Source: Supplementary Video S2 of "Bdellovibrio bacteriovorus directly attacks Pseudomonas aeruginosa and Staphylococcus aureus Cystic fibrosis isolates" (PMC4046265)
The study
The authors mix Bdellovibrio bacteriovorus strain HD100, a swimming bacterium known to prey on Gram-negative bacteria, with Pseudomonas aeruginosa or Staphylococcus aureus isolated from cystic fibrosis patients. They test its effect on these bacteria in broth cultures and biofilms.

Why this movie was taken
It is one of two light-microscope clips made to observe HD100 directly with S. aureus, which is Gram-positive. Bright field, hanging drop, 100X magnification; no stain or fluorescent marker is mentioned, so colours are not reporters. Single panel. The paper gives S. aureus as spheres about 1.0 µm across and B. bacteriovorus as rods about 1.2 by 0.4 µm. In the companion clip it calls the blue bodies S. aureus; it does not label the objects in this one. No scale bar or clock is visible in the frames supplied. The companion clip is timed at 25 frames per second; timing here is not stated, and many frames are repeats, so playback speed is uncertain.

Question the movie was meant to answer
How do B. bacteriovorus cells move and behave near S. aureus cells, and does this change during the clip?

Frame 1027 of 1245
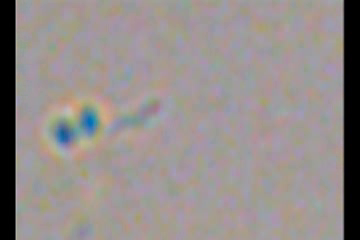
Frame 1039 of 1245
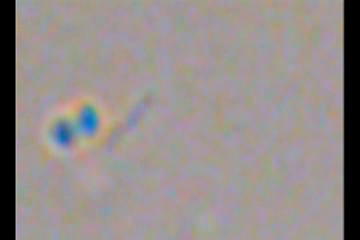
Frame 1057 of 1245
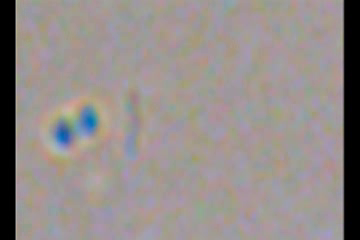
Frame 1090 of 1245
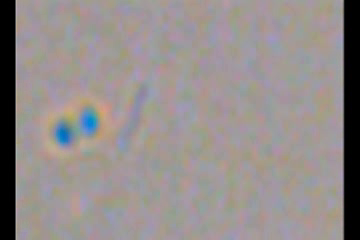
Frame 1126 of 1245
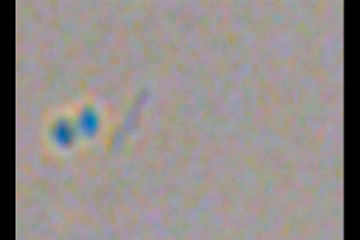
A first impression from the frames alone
The resident body loosens in graded steps before it leaves. Seen: for about 1000 frames the body swings by roughly ten degrees at most. It then turns in steps of about 20 and 40 degrees while its near end slides along the coccus flank (frames 1024 to 1042). It next rocks by a few tens of degrees about its middle (1057 to 1172), flips by 80 to 90 degrees (1192 to 1234), and finally swims off. Known: adhesion by several weak bonds usually frees a cell progressively as bonds are lost, and predation-competent attachment to Gram-negative prey becomes irreversible. Inference: the sequence looks like serial loss of adhesive contacts or a gradual return of motor torque, not one snap from a single polar bond. An abandoned reversible attachment to unsuitable prey is one reading, and simple adhesion to glass is another.

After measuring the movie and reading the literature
Predator cell frees itself in stages before leaving
In the one departure filmed here, a predatory bacterium parked beside two Staphylococcus cells stays still for most of the clip, then swings clear and rocks about its own middle, then flips wildly and swims away; what it was holding on to is not known.

In this clip's one departure, the slender cell beside two cocci leaves in stages, but not quite as described. No control or replicate exists, and the only other departure, in Movie1, does not show the sequence.

For about 1000 file frames its angle stays within roughly 10-30 degrees. In all 28 overlapping plateau windows the median step is at most 2.4 degrees, close to tracker noise. Between 1021 and 1024 it turns 15 degrees, drifts, then jumps 44 degrees at 1042. It rocks between 38 and 101 degrees until 1189, with a median step of 4 degrees. From 1195 to 1234 it flips, median step 46 degrees, and at 1237-1243 it swims away. Plateau jitter rises slightly beforehand, possibly because refocusing lowered contrast.

The first reader said the near end slides along the coccus flank. Instead, by 1042 the body stands clear, about 1.5 um from the coccus centre with roughly a 1 um gap, returning closer near 1135-1165. Yet it does not drift off. Its stillest point lies just past mid-body; rods pasted into real frames show that a near-tip hinge would look different. Movie1's visitor gives a real contrast: the same analysis finds its pivot at the near end, beside the coccus. So after the first release something other than direct polar contact confines this cell. The glass or drop surface is the simplest candidate, but untested. Against a single firm anchor, the stillest point wanders and the centroid's spread keeps growing. At 1192-1195 the centre shifts about 16 px and the near half changes contrast.

This favours loss of at least two constraints over one snap of a polar bond, at about 55%. Thermal motion could explain the rocking; flipping probably needs the motor. Both statements assume 25 frames per second. Whether the cell was ever bound to the coccus cannot be decided. The refocus and background jump came earlier; a swimmer passed after the first step, though before the 44 degree jump.

The paper uses this clip as an example of steady attachment; its ending is not described in the passages read, and Figs 1, 2 and 4 do not show it. P. aeruginosa is already known to spin on its flagellum before detaching, and multiple weak tethers on glass are established. What remains is one uncontrolled example in Bdellovibrio, and a caution that steady attachment may include adhesion to the substrate.

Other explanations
These overlap, so they do not sum to one.
1) Abandoned reversible attachment to unsuitable prey as the only bond (about 15%). For: near end 21-25 px from the coccus centre for 1000 frames; SEM shows polar contact; Movie1's visitor does pivot at its pole. Against: here the cell stays confined while clear of the coccus.
2) Surface adhesion throughout, coccus incidental (about 35%). For: mid-body rocking off the coccus. Against: stillest point wanders; no bare-glass rods to compare.
3) A flagellar or pilus tether (about 20%). For: 4 um flagellum in Fig 4B; P. aeruginosa spins on its flagellum before detaching; a wandering pivot suits a loose tether. Against: the rocking is not polar.
4) Gradual return of motor torque (about 15%). For: flipping exceeds thermal motion if 25 fps. Against: rocking needs no torque; onset at 1192-1195 is abrupt.
5) Knock by a swimmer (about 10%): it passes at 1027-1036, after the 15 deg step at 1024, but before the 44 deg jump.
6) Focus or splice artefact (under 5%): both earlier; cocci still.
7) Swap with another cell at 1192 (about 5%): no second body persists, but frames 1192, 1207 and 1240 look blended.

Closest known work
PMC4046265 (opened; nearest): same clip and species; steady attachment to S. aureus, later detachment. Staged release is not described in passages read.
PMC7042694 (opened, passages): P. aeruginosa on a surface; flagellum-mediated spinning generally results in detachment, with type IV pili affecting body tilt. Same: spin, then leave. Differs: species, bare surface, pole-attached cells.
PMC6855561 (opened, passages): flagellum-tethered P. aeruginosa scored rotating, attached along the long axis, or detached. Same states; differs in species and antibody-coated glass.
PMC5491521 (opened, passages): many reversible tethers and confined Brownian motion on glass. Same idea of several weak bonds; differs in coccal strains, nanometre motion, and arguing tethers do not all release together.
PMC9769668 (opened; only abstract matched): prey recognition by OmpF, no detachment kinetics seen.
PMC4237445 (not opened, abstract in search): pili in predation.
Left as new: one example of hold, mid-body rocking, flipping, departure by Bdellovibrio beside a Gram-positive cell.

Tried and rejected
Two Movie1 trackers failed on the coccus halo and frame edge; background subtraction worked. Swimmer detection found nothing, then one event, missing swimmers plain in a check, so no swimmer statistic is claimed. The first pasted-rod test clipped the rod and was redone at three contrasts. Plateau pivots near (128-130,117-119) suggested a mid-body anchor, but a check shows a 2 deg near-tip swing would be misread the same way; dropped. A single fixed glass anchor was weakened by the wandering stillest point.

